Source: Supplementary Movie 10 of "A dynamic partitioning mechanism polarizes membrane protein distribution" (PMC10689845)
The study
The authors image living cells, mainly the amoeba Dictyostelium discoideum, to ask how different classes of membrane proteins come to be distributed over the plasma membrane when signalling is active.

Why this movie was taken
It is part of a set of global receptor activation tests, in which chemoattractant is added to the whole chamber so that receptors all around the cell are stimulated. Developed Dictyostelium cells co-express PKBR1-KikGR (an Akt/SGK-related kinase held on the membrane by an N-terminal myristoyl lipid) and PHCrac-mCherry (a biosensor for the lipid PIP3). Cells were pre-treated with 5 µM Latrunculin A, which blocks actin polymerization and immobilizes them. cAMP (10 µM final) is added at time 0; a label marks stimulation. Confocal imaging, one frame every 2.5 s, clock from -27.5 to 95.0 s. Two panels show the same cell: left, green, taken to be PKBR1; right, magenta, taken to be PHCrac (assigned from the text, not from panel labels). Scale bar 10 µm.

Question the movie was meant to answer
Does the distribution of either protein between membrane and cell interior change after uniform stimulation, and if so, how and when?

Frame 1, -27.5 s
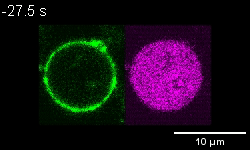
This Dictyostelium cell is unstimulated, with its kinase on the membrane and its lipid sensor free in the cytosol. From other work, developed cells carry cAMP receptors that act through G proteins and Ras to activate PI3-kinase; PTEN, which degrades PIP3, leaves the membrane, and PIP3 rises. PHCrac reports this because its PH domain binds PIP3, so it shuttles between cytosol and membrane as the lipid comes and goes. PKBR1 is attached differently, by a myristoyl lipid that needs no PIP3, and it is normally activated by TORC2 and PDK1 (PMC3969243). Adding cAMP everywhere asks whether a lipid-anchored protein leaves the membrane, stays or only rearranges within it when signalling switches on, with PHCrac as the proof that the cell responded.

Here PKBR1 forms a nearly continuous rim around an almost empty interior that holds only a few faint specks, perhaps vesicles. The rim is somewhat uneven, with a thick double spot at one place that is probably a small membrane fold or bleb. Outside, a small PKBR1-bearing knob that also holds a little PHCrac touches the rim, so fragments, tethers or neighbouring membrane lie against this cell at rest. PHCrac fills the cell with no rim, so membrane PIP3 is low; the few dim patches inside are probably vacuoles or other organelles that exclude it. The cell is a smooth sphere about 10 µm across, as expected without actin polymerization, so protrusions should not confuse the readout.

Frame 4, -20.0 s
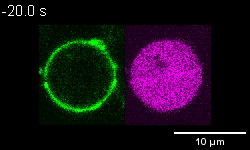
The cell holds its resting state: over these 7.5 s before cAMP arrives, neither protein moves between membrane and cytosol. PKBR1 stays in its rim with an almost empty interior, and PHCrac stays throughout the cytosol with no rim, so PIP3 synthesis and breakdown are probably balanced at a low level. Latrunculin-treated cells can, in other work, fire spontaneous PIP3 patches without any chemoattractant; none appears in this optical section, which makes a later rim easier to credit to the stimulus.

What does change is inside: the region that excludes PHCrac fades from one side of the cell and becomes clearer on another within a few seconds. Vacuoles or other organelles are probably drifting through the confocal plane, since loss of actin does not stop Brownian or microtubule-based movement. The PKBR1-rich bulge stays at the same site and only changes shape slightly, which fits a persistent membrane fold or bleb rather than a signalling patch, as PHCrac does not gather there.

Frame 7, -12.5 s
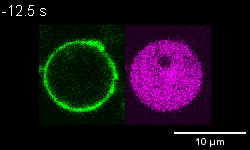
The cell is still at rest: PKBR1 remains in the rim and PHCrac in the cytosol, with no PHCrac rim or patch, so PIP3 stays low. PKBR1 is not simply static within the membrane. Small thickenings along one flank shift and merge between frames, and the bulge loses its double outline and flattens. Folds relaxing without cortical actin, or lateral movement of the protein, could explain this, and PHCrac follows neither, so PIP3 signalling is an unlikely cause.

Inside, the faint area excluding PHCrac sharpens into a round hole about 1.5–2 µm wide. It is probably a vacuole moving into the optical section, or a contractile vacuole filling. PKBR1 forms no visible ring around it, which suggests that the myristoylated kinase favours the plasma membrane over this compartment. A slightly PHCrac-richer zone beside the hole could be the nucleus, if the sensor enters it, or organelle-poor cytoplasm.

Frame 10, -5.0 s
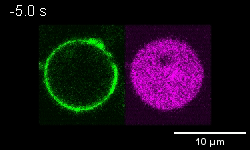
The cell is still at rest just before cAMP arrives, with PKBR1 on the membrane and PHCrac in the cytosol. PHCrac forms no rim or patch, so this section shows no sign of raised PIP3, and PKBR1 does not build up inside the cell.

Within the membrane, PKBR1 keeps shifting locally. The small thickenings on the flank blend into a smoother, broad arc, and by -5.0 s the stretch between this arc and the bulge is thin and nearly broken. A weak spot nearer the bulge had appeared at -10.0 s and partly filled in, so this is probably membrane tilting or folding through the optical section rather than lasting loss of protein. A spontaneous signalling patch is unlikely, because PHCrac does not gather at the matching edge.

The compartment excluding PHCrac blurs and fades after -10.0 s. It probably drifts out of the section, though contractile vacuole emptying is possible; this loss of contrast gives no evidence of continued filling.

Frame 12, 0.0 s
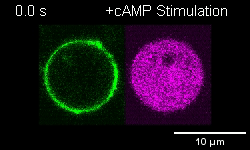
CAMP is marked as added at 0.0 s, but neither protein has responded yet. PKBR1 still outlines the membrane around a nearly empty interior, and PHCrac still fills the cytosol with no rim, so PIP3 has not visibly risen. The delay is expected: cAMP must reach the cell, and the chain from receptor through G protein and Ras to PI3-kinase takes time. In other work on uniformly stimulated cells, PHCrac reaches the membrane within several seconds.

The thin stretch of membrane beside the bulge regains PKBR1 and the rim is almost continuous again, while the bulge shrinks to a small point. Recovery this fast supports a fold or tilt through the optical section rather than lasting loss of the kinase. It begins before the label, so cAMP need not be the cause.

The compartment excluding PHCrac darkens again in nearly the same place, so its earlier fading was more likely drift in focus than contractile vacuole emptying.

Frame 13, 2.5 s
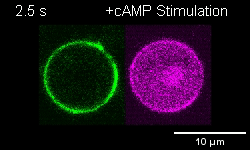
The cell has now responded: PIP3 is rising around the whole plasma membrane, and PHCrac is leaving the cytosol to bind it. Within one 2.5 s frame PHCrac forms a thin rim around most of the circumference while the cytosol dims, as expected if a fixed pool of sensor moves to new binding sites. Receptors all around the cell are probably driving Ras and PI3-kinase, with PTEN loss helping, and none of this needs polymerized actin. The rim is still patchy, so PIP3 may not be rising equally everywhere.

A central zone about 3 µm wide keeps its PHCrac and now stands out. This favours the earlier guess that it is the nucleus, since organelle-poor cytoplasm should drain with the rest, whereas nuclear sensor must first pass through the pores.

PKBR1 stays in its rim with no gain inside the cell, so its myristoyl anchor shows no early release. The vacuole is harder to see, partly because the surrounding cytosol has dimmed.

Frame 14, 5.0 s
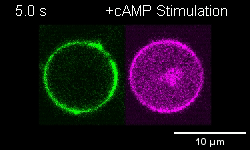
PIP3 keeps building around the whole membrane, and PHCrac binding has gone from a patchy rim to a thick, nearly continuous one while the cytosol dims to about two-thirds of its level at 0.0 s. The sensor is still being drawn from the cytosol, so PIP3 synthesis probably still outpaces breakdown.

The rim is not equally strong. PHCrac is weak along the flank where PKBR1 is densest, an arc that existed before cAMP, so the two proteins may favour different membrane regions. But PHCrac is also weak along a second stretch, roughly opposite the bulge, where PKBR1 is only moderate, so the mismatch could be chance in one section. At the bulge, PHCrac now has a small bright spot beside PKBR1's. A fold would do this, because extra membrane should concentrate any bound protein once PIP3 is present.

The central PHCrac zone persists but is smaller and fuzzier at its edges, which fits a nucleus losing sensor slowly through its pores, though drift in focus is possible. PKBR1 still shows no visible release into the cytosol.

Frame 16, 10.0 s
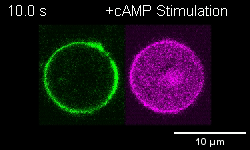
The PIP3 response has passed its peak and is being switched off, although cAMP is presumably still present all around the cell. PHCrac holds a strong rim at 7.5 s, then by 10.0 s the rim thins to about two-thirds of its peak and the cytosol brightens, so the sensor is returning to the interior as its binding sites disappear. This fits adaptation: in other work on actin-free cells, the RasGAP C2GAP1 is needed for the PIP3 response to end (PMC8362602), while returning PTEN and other phosphatases remove PIP3.

The loss is uneven. PHCrac is faint along the PKBR1-rich flank but lingers on the opposite side. The faint stretch also runs on toward the bulge, where PKBR1 is only average, and at the bulge itself PHCrac stays as strong as on much of the rim although PKBR1 is dense, so the two proteins do not simply avoid each other.

The central zone now stands out less, mainly because the cytosol refills around it, and the neighbouring vacuole regains contrast. PKBR1 keeps its rim with no clear cytosolic gain, so it stays membrane-bound through the PIP3 rise and early fall.

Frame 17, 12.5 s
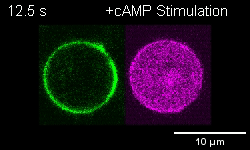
The cell is rapidly clearing PIP3 from its membrane, and PHCrac has largely returned to the cytosol. Within 2.5 s its rim shrinks to thin, broken remnants, about two-fifths of the peak, while the interior brightens almost to the level of the edge. PH domains bind PIP3 reversibly, so the rim's decay probably tracks PIP3 breakdown by PTEN and other phosphatases as PI3-kinase activity falls. The switch-off is slower than the rise: the rim reached half its peak within 2.5 s of the cAMP label, but needs about 4 s after 7.5 s to lose half. Neither step needs polymerized actin.

The remnants lie mainly opposite the PKBR1-rich flank and along the membrane facing away from the bulge, with a faint trace near the bulge. PKBR1 is also fairly strong along part of this membrane, so the idea that the two proteins favour different regions holds only loosely here.

The central zone blends further into the refilled cytosol, as expected if it had simply kept its sensor while the cytosol drained. PKBR1 stays in its rim with no clear cytosolic gain; only the bulge flattens slightly.

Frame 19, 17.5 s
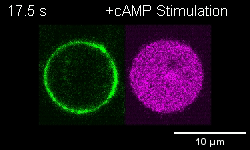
The cell is ending its first PIP3 response: at 15.0 s only a faint trace of PHCrac rim remains, and at 17.5 s the sensor fills the cytosol up to the edge with no distinct rim. The cytosol is still slightly dimmer than before cAMP, so the last return may be unfinished. PIP3 has probably fallen near its resting level, although the sensor cannot show a small residue. The visible rim thus lasted from 2.5 s to about 15 s. The bath cAMP is unlikely to have been degraded so soon, so the shutdown fits adaptation downstream of the receptors rather than loss of stimulus. In other work, wild-type cells without polymerized actin also answered a uniform dose of 10 µM Sp-cAMP with a transient PHCrac rim (PMC8362602).

PKBR1 has stayed in its rim through the whole pulse, with no clear cytosolic gain, so its anchoring does not follow PIP3. Its density along the flank and at the bulge still shifts slightly, as it did before cAMP.

The central zone remains slightly richer in PHCrac even with the cytosol refilled, so slow nuclear exit alone does not explain it; the sensor may be mildly enriched there, as it seemed to be at rest.

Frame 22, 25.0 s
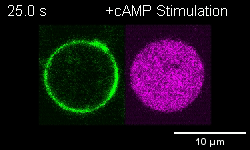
The cell completes its return to rest and stays adapted: PHCrac finishes refilling the cytosol by about 22.5–25.0 s, reaching its pre-cAMP level, and forms no rim or patch. cAMP is presumably still bound to receptors all around the cell, yet PIP3 does not visibly rise again, so PI3-kinase output and PIP3 breakdown are probably back in balance near the resting level.

PKBR1 remains on the membrane without clear cytosolic gain. It keeps rearranging locally: the stretch between the bulge and the dense flank thins at 20.0 s and refills by 25.0 s, while the bulge lengthens into a thicker, blurred arc. The same happened before cAMP, and PHCrac does not gather there, so membrane folding or tilt still explains it better than signalling. Faint PKBR1 specks inside come and go, possibly endosomes. Similar specks were present before cAMP, and they are too weak to count as release.

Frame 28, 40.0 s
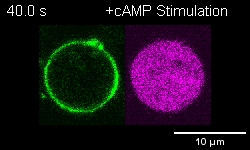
The cell remains adapted for another 15 s: PIP3 does not visibly rise again, although cAMP is presumably still present. PHCrac fills the cytosol up to the edge throughout, with no rim or patch even at 40 s, so PI3-kinase activity probably stays balanced by phosphatases. A lasting second PHCrac response is known from actin-free cells in a cAMP gradient, at the side facing the source (PMC13163001), and from uniformly stimulated cells lacking a RasGAP (PMC8362602). Its absence fits a normally adapting cell with no direction to follow, though one optical section could miss a small patch.

PKBR1 keeps its rim, still densest along the same flank, with no progressive gain inside the cell. Any delayed release triggered by the first pulse should be appearing by now, which strengthens the case for stable anchoring. The bulge contracts from a blurred arc into two adjoining spots, much like its form before cAMP. This reversal fits a persistent fold or bleb turning through the section, and PHCrac does not gather there.

The vacuole's contrast fluctuates near its earlier position, most likely from slight drift through focus.

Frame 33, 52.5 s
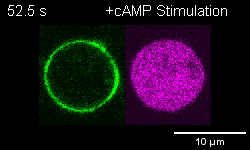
The cell remains adapted through 52.5 s, with no visible second PIP3 response. PHCrac fills the cytosol up to the edge and forms no rim or patch, so PI3-kinase output probably stays matched by phosphatases even if cAMP still occupies the receptors.

PKBR1 stays on the membrane with no steady gain inside the cell, about 50 s after stimulation. The bulge merges from two spots into a smooth, thickened arc, while the stretch between it and the dense flank thins around 42.5–50.0 s and then refills. This is at least the third such thin-and-refill cycle, including one before cAMP, which again favours a moving fold or tilted membrane over a cAMP response.

The area excluding PHCrac blurs at 45.0–50.0 s, and by 52.5 s a dim area lies closer to the dense flank, with the PHCrac-richer zone, probably the nucleus, beside it. The organelles are probably drifting slowly inside the cell, which needs no polymerized actin; a second vacuole coming into focus is also possible.

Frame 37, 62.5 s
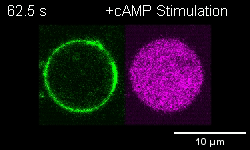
The cell remains adapted a minute after stimulation. PHCrac fills the cytosol up to the edge with no rim or patch, so this section still shows no second PIP3 response. PKBR1 also keeps its rim, and the kinase does not build up diffusely inside.

A small part of the PKBR1 pool does seem to sit on an internal membrane. A faint ring about 1 µm across, hinted at by 55.0 s and clearer from 57.5 s, lies beneath the rim and persists at 62.5 s. It is probably an endosome or other vesicle drifting into the section. This would be membrane-attached kinase, not release into the cytosol, and since faint PKBR1 specks lay inside the cell before cAMP, nothing links the ring to stimulation. PKBR1's preference for the plasma membrane is therefore strong but perhaps not absolute.

The stretch between bulge and dense flank thins again, continuing its earlier cycles. The PHCrac-richer zone, probably the nucleus, now lies nearer the dense flank beside a dimmer area, so the organelles have probably drifted within the cell or through the section.

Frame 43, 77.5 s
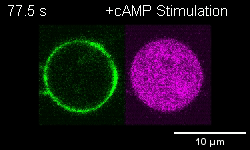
The cell stays adapted: 77.5 s after stimulation, PHCrac still fills the cytosol up to the edge with no rim or patch, so no second PIP3 response appears in this section. PKBR1 keeps its rim and does not build up diffusely inside, while the bulge thickens around 75 s and then spreads into an arc that refills the thin stretch beside it.

The PKBR1 ring inside fades after 62.5 s and leaves only a vague haze nearby, which fits a vesicle leaving focus and gives no sign of growing internalization.

Outside the cell, a PKBR1-bearing strand reaches the rim at 67.5–70.0 s, fades at 72.5 s and meets it again at 75.0–77.5 s. PHCrac is faintly present there at first, so it may hold some cytoplasm. A similar knob touched the rim at a nearby place before cAMP, so such contact does not need stimulation. Without actin polymerization it is unlikely to be a new pseudopod; a membrane tether, a drifting fragment or a neighbour's edge is more likely.

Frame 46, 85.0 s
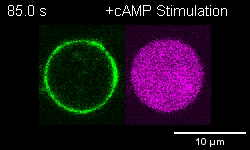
The cell stays adapted through 85.0 s, with PIP3 signalling still quiet. PHCrac fills the cytosol up to the edge and forms no rim or patch, while PKBR1 keeps its continuous rim, still densest on the same flank, with no diffuse gain inside. Stable anchoring of the kinase therefore holds long after the PIP3 pulse ended.

The PKBR1-bearing material outside the cell proves mobile. The tuft stays beside the rim from 80.0 to 85.0 s, changing shape and still touching at 85.0 s. A separate curved piece, under 1 µm across and perhaps a small ring, appears farther out at 80.0 s and is gone at 82.5 s. PHCrac is faintly present where it appears, so it may be a small membrane-bound fragment holding some cytoplasm. Its brief visit favours loose material or a flexible tether drifting through the section over kinase being shed in response to cAMP.

Inside, the PKBR1 haze condenses into a faint spot or ring by 85.0 s, probably a vesicle returning to focus. The bulge remains a broad arc and thins slightly.

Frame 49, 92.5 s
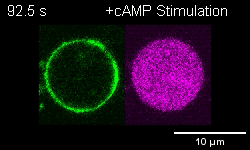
The cell stays adapted through 92.5 s, with PIP3 signalling still quiet. PHCrac fills the cytosol up to the edge with no rim or patch, and PKBR1 keeps its rim with no diffuse gain inside. In this section, then, uniform cAMP has drawn one brief pulse of PHCrac to the membrane, while the myristoylated kinase has never visibly left it.

More PKBR1-bearing material gathers outside the cell, on the side opposite the dense flank. A short rod about 1–2 µm long appears away from the rim at 90.0 s and is only a small spot by 92.5 s, while fainter tufts strengthen nearer the membrane. PHCrac is faintly present along the rod, so it probably encloses some cytoplasm, like the earlier ring. Loose fragments, flexible tethers or the edge of a neighbouring cell could all explain this; the rim does not thin as they appear, so bulk shedding is unlikely.

Inside, the suspected vesicle blurs back into haze, and the bulge thickens again modestly, as it has before.

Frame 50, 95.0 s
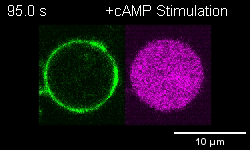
The cell ends the movie still adapted: PHCrac fills the cytosol up to the edge with no rim or patch, and PKBR1 keeps its rim without building up inside. Uniform cAMP has therefore produced one visible PIP3 pulse, over within about 15–17 s, while the kinase stayed on the membrane throughout. The PHCrac pulse shows that the cell responded, so PKBR1's lack of release is not a failure of stimulation. One section of one cell cannot exclude small exchange with the cytosol or subtle rearrangement within the membrane.

Outside, on the side opposite the dense flank, a short PKBR1-bearing strand again meets the rim, close to where one did from 67.5 s, while the separate spot and the upper tuft fade. Repeated contact near one place fits a flexible tether, though a neighbouring cell or fragment touching the membrane would look similar, and a knob already touched this side of the cell before cAMP. PHCrac is at most faint there and does not gather at the contact, so a local PIP3 response or a new protrusion is unlikely.

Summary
The cell senses cAMP through surface receptors which, from other work, act through G proteins and Ras to switch on PI3-kinase. PHCrac binds the resulting PIP3 and so moves between cytosol and membrane, whereas PKBR1 is held on the membrane by its myristoyl lipid. From -27.5 to 0.0 s the cell rested, with PKBR1 in the rim and PHCrac in the cytosol. At 2.5 s PIP3 rose around most of the membrane, drawing PHCrac into a patchy rim as the cytosol dimmed. The rim was strong and nearly continuous at 5.0–7.5 s, when the cytosol had lost about a third of its PHCrac signal. It thinned by 10.0 s, broke up at 12.5 s, left a faint trace at 15.0 s and was gone by 17.5 s; the cytosol finished refilling by about 25 s. This shutdown probably reflects adaptation, since cAMP was presumably still present; in other work, actin-free cells need the RasGAP C2GAP1 to end the response (PMC8362602). PHCrac then stayed cytosolic to 95.0 s, without a visible second response. PKBR1 kept its rim throughout, shifting only locally, much as it had before cAMP. Because actin polymerization was blocked, neither the rise nor the fall of PIP3 needed it.

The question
Yes for PHCrac, no visible change for PKBR1. PHCrac moved from cytosol to membrane within one frame of the 0.0 s label (2.5 s), peaked around 5.0–7.5 s and had lost its rim by 17.5 s. PKBR1 stayed on the membrane, and its interior signal stayed flat, including at 2.5–12.5 s, when PHCrac proves that the cell responded. In a companion cAMP movie another membrane marker loses part of its rim and fills the interior, so such a release can be seen with this assay. The movie answers clearly for this cell and section: the 0.0, 5.0 and 17.5 s frames show the PHCrac cycle, and those at 62.5 and 95.0 s exclude obvious late release. It cannot exclude small PKBR1 exchange, brief changes between frames or redistribution along the membrane, and the panel assignment comes from the text.

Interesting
PIP3 rose and fell unevenly. PHCrac was weak along the PKBR1-densest flank from 2.5 s and faint there by 10.0 s, but lingered opposite. The membrane may hold domains that differ in PIP3 breakdown or protein affinity. Confidence is low: PHCrac was strong at the PKBR1-rich bulge at its peak, and also weak on one stretch with only moderate PKBR1. Volumetric imaging with a uniform membrane marker and PTEN would test it.

A central zone kept at least nine-tenths of its PHCrac while the cytosol lost a third. It was slightly richer in sensor even before cAMP. It is probably the nucleus, losing sensor slowly through its pores; confidence is moderate. A nuclear marker and photobleaching would test this.

PKBR1-bearing material touches the cell repeatedly from 67.5 s, opposite the dense flank. A similar knob already touched that side from -27.5 s, so cAMP probably did not create it. It could be a membrane tether, a fragment or a neighbour's edge; confidence in any one is low. A wider field, z-stacks and an unstimulated control would help.

